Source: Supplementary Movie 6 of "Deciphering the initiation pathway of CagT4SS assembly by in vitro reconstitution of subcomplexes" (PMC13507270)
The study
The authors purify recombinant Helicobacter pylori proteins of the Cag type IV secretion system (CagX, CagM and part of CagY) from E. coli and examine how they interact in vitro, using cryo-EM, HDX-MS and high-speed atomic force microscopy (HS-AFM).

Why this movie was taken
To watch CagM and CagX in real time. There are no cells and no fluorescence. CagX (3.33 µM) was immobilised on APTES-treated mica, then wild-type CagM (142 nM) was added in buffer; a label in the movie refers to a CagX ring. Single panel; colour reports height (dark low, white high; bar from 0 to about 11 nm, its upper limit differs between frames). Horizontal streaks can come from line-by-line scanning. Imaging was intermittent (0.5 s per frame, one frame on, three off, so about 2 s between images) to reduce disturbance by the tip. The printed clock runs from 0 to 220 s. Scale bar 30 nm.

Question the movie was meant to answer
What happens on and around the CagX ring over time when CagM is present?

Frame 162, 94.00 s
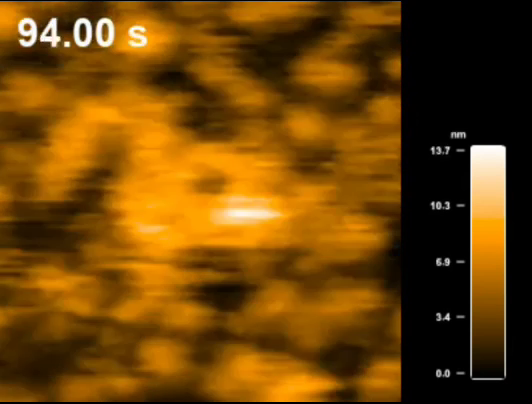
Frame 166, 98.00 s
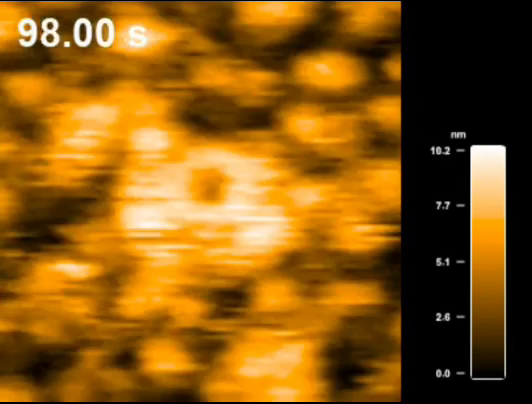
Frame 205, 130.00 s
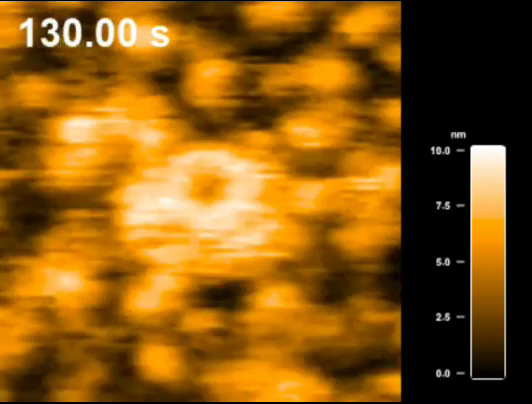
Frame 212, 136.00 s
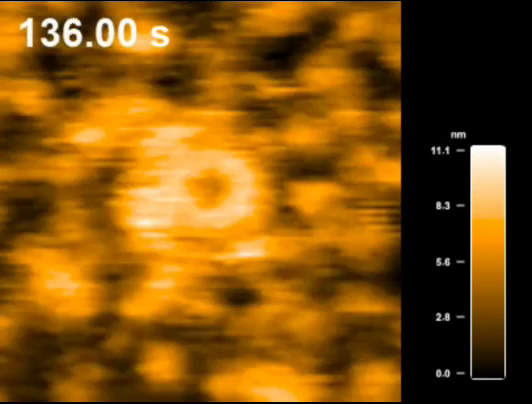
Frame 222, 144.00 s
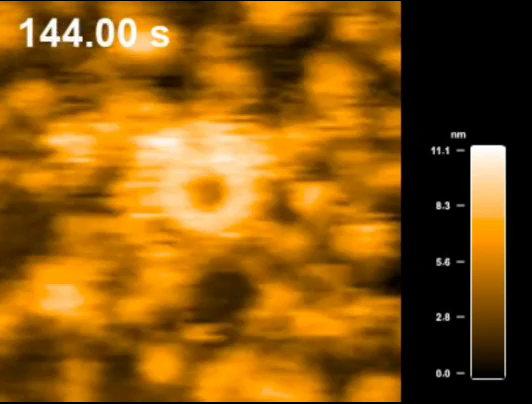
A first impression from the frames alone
Whole arcs of the edge fill within one 2 s step, and one later clears almost as fast. Frames show: broad arcs gain several nm of height at 94, 154 and 182 s. The first holds about 40 s and clears between 136 and 140 s. Established: linked multivalent binders can bind and leave cooperatively. Inference: CagM may attach as pre-linked chains, or a first copy may recruit neighbours within 2 s. Cooperative binding would help build a ring at low CagM while leaving it reversible until other subunits lock it.

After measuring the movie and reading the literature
Arcs around a CagX ring fill in steps
On one bacterial protein ring, 3 of 10 detected rim gains covered a wide arc within a single 2-second gap between images while 7 covered about one binding site, and the one long-lived arc emptied in stages; the source paper already describes this binding as reversible and cooperative, and the images are too far apart to show whether pieces arrive joined together.

The test that would settle this finding, continuous sub-second imaging of the same ring, cannot be run on this movie, and the available test of simultaneity came out weak. What follows concerns one ring.

Helicobacter pylori builds part of its Cag secretion machine from a CagX ring to which an outer rim of CagM is added. The first reader claimed that whole arcs of the rim fill within 2 s and that one clears nearly as fast, and inferred cooperative or pre-linked binding.

The named gains are real. After conversion to height with each image's own scale, the south-east rises from 2.1 to 5.3 nm at 94 s and the south-west to south from 1.3 to 5.2 nm at 182 s; at 154 s the east refills over two intervals. Counted without sector borders, however, only 3 of 10 gains are wide, 90-120 degrees; 7 of 10 are 45-60 degrees, about one of the authors' seven sectors. The clearing is narrower than claimed: the arc that stood for about 40 s empties in stages over about 6 s, and 0 of 4 losses are wide. As it starts, the north fills, a single coincidence not above chance. Four control annuli in the background produced no event of 90 degrees but one of 75. Ring position, crest and mean background are steady, so offset, tip change or drift is not the cause.

Mechanism is untested. Neighbouring gains in the same interval exceed a shuffled null only for some placements of the sector borders (p 0.04-0.30). Filling is likelier beside filled sectors, but fixed site differences could do that on one ring. The authors' apparent dwell times of 0.2-0.4 s leave room for several additions inside a 2 s gap. Movie 7 is not above its null and mutant Movie 9 is too poor to count as a negative. The material at the rim is not labelled.

The source paper already reports the main biology: repeated binding and dissociation on this ring before completion and 2.7-fold cooperativity on CagX rings. Its authors say CagM fills CagX rings one by one and lands pre-formed on CagX-CagY rings. Most steps here agree with that. Supplementary Figs 4, 25 and 26 were viewed and none analyses steps; Fig. 2b and Fig. 6 were available only as legends.

I judge cooperative or fast sequential filling most likely (65%) and block arrival possible (22%). What is left as new is small: at most three wide gains on one CagX-only ring.

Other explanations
1) Pre-linked CagM oligomer lands as a block: about 22%. For: 3 of 10 gains are 90-120 degrees wide; CagM forms filaments and small oligomers on the surface (Supplementary Fig. 26c, a check, on bare mica); intact rims land on CagX-CagY. Against: 7 of 10 gains and 4 of 4 losses are about one sector wide; one of the three wide gains took two intervals; simultaneity is weak; the authors say one by one on CagX rings. An overshoot on arrival is not general: the first image is higher than the next four by 0.55 nm (94 s) and 0.99 nm (182 s), but -0.07 nm at 154 s, and positive in only 6 of 10 gains.
2) Tip-driven displacement as main cause: about 8% for gains, more for losses. For: streaks; authors admit tip perturbation; streptavidin is unbound by the tip. Against: ring and background stay put.
3) Mobile non-specific protein crowding the rim: about 4%. For: background jumps of up to 4.19 nm and one 75-degree control event. Against: no control event reached 90 degrees, and the end state is a full rim 4.3-4.4 nm high at 13-18 nm radius, matching the about 33 nm double ring.
4) Offset, tip-shape change or drift: about 1%.

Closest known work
Nearest: PMC13507270 (source, opened): same movie; reversible, cooperative, sector-wise binding of CagM. Left as new: only that 3 of 10 gains on one CagX-only ring appear wider than one sector between images, where the authors describe one-by-one filling. PMC9884259 (opened, passages): HS-AFM of streptolysin O rings, change spreads between neighbours; insertion, not binding. PMC7496922 (opened, passages): HS-AFM tip unbinds streptavidin; same artefact risk. PMC11024343 (opened, passages): CagM needed for an organised cap; no dynamics. PMC11296705 (cofilin clusters) and PMC7511236 (CagM structure): search abstracts only, not opened.

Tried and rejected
Against the reading: wide gains are the minority (3 of 10); 0 of 4 losses are wide; one control annulus produced a 75-degree gain; background patches reach 4.19 nm; simultaneity p values depend on sector border; Movie 7 is not above null; Movie 9 is unusable as a negative; arrival overshoot is not general; the event width depends on threshold. SE-to-N exchange as a pattern: gain plus loss in the same interval is no more frequent than chance (p 0.44-0.79), so 136 s is a single event. Rejected causes: offset, tip change, drift. Movies 7 and 9 used a fixed 6 nm bar limit, so only relative heights count. The 8 s colour-bar label was first misread as 10.6 and corrected to 9.6.

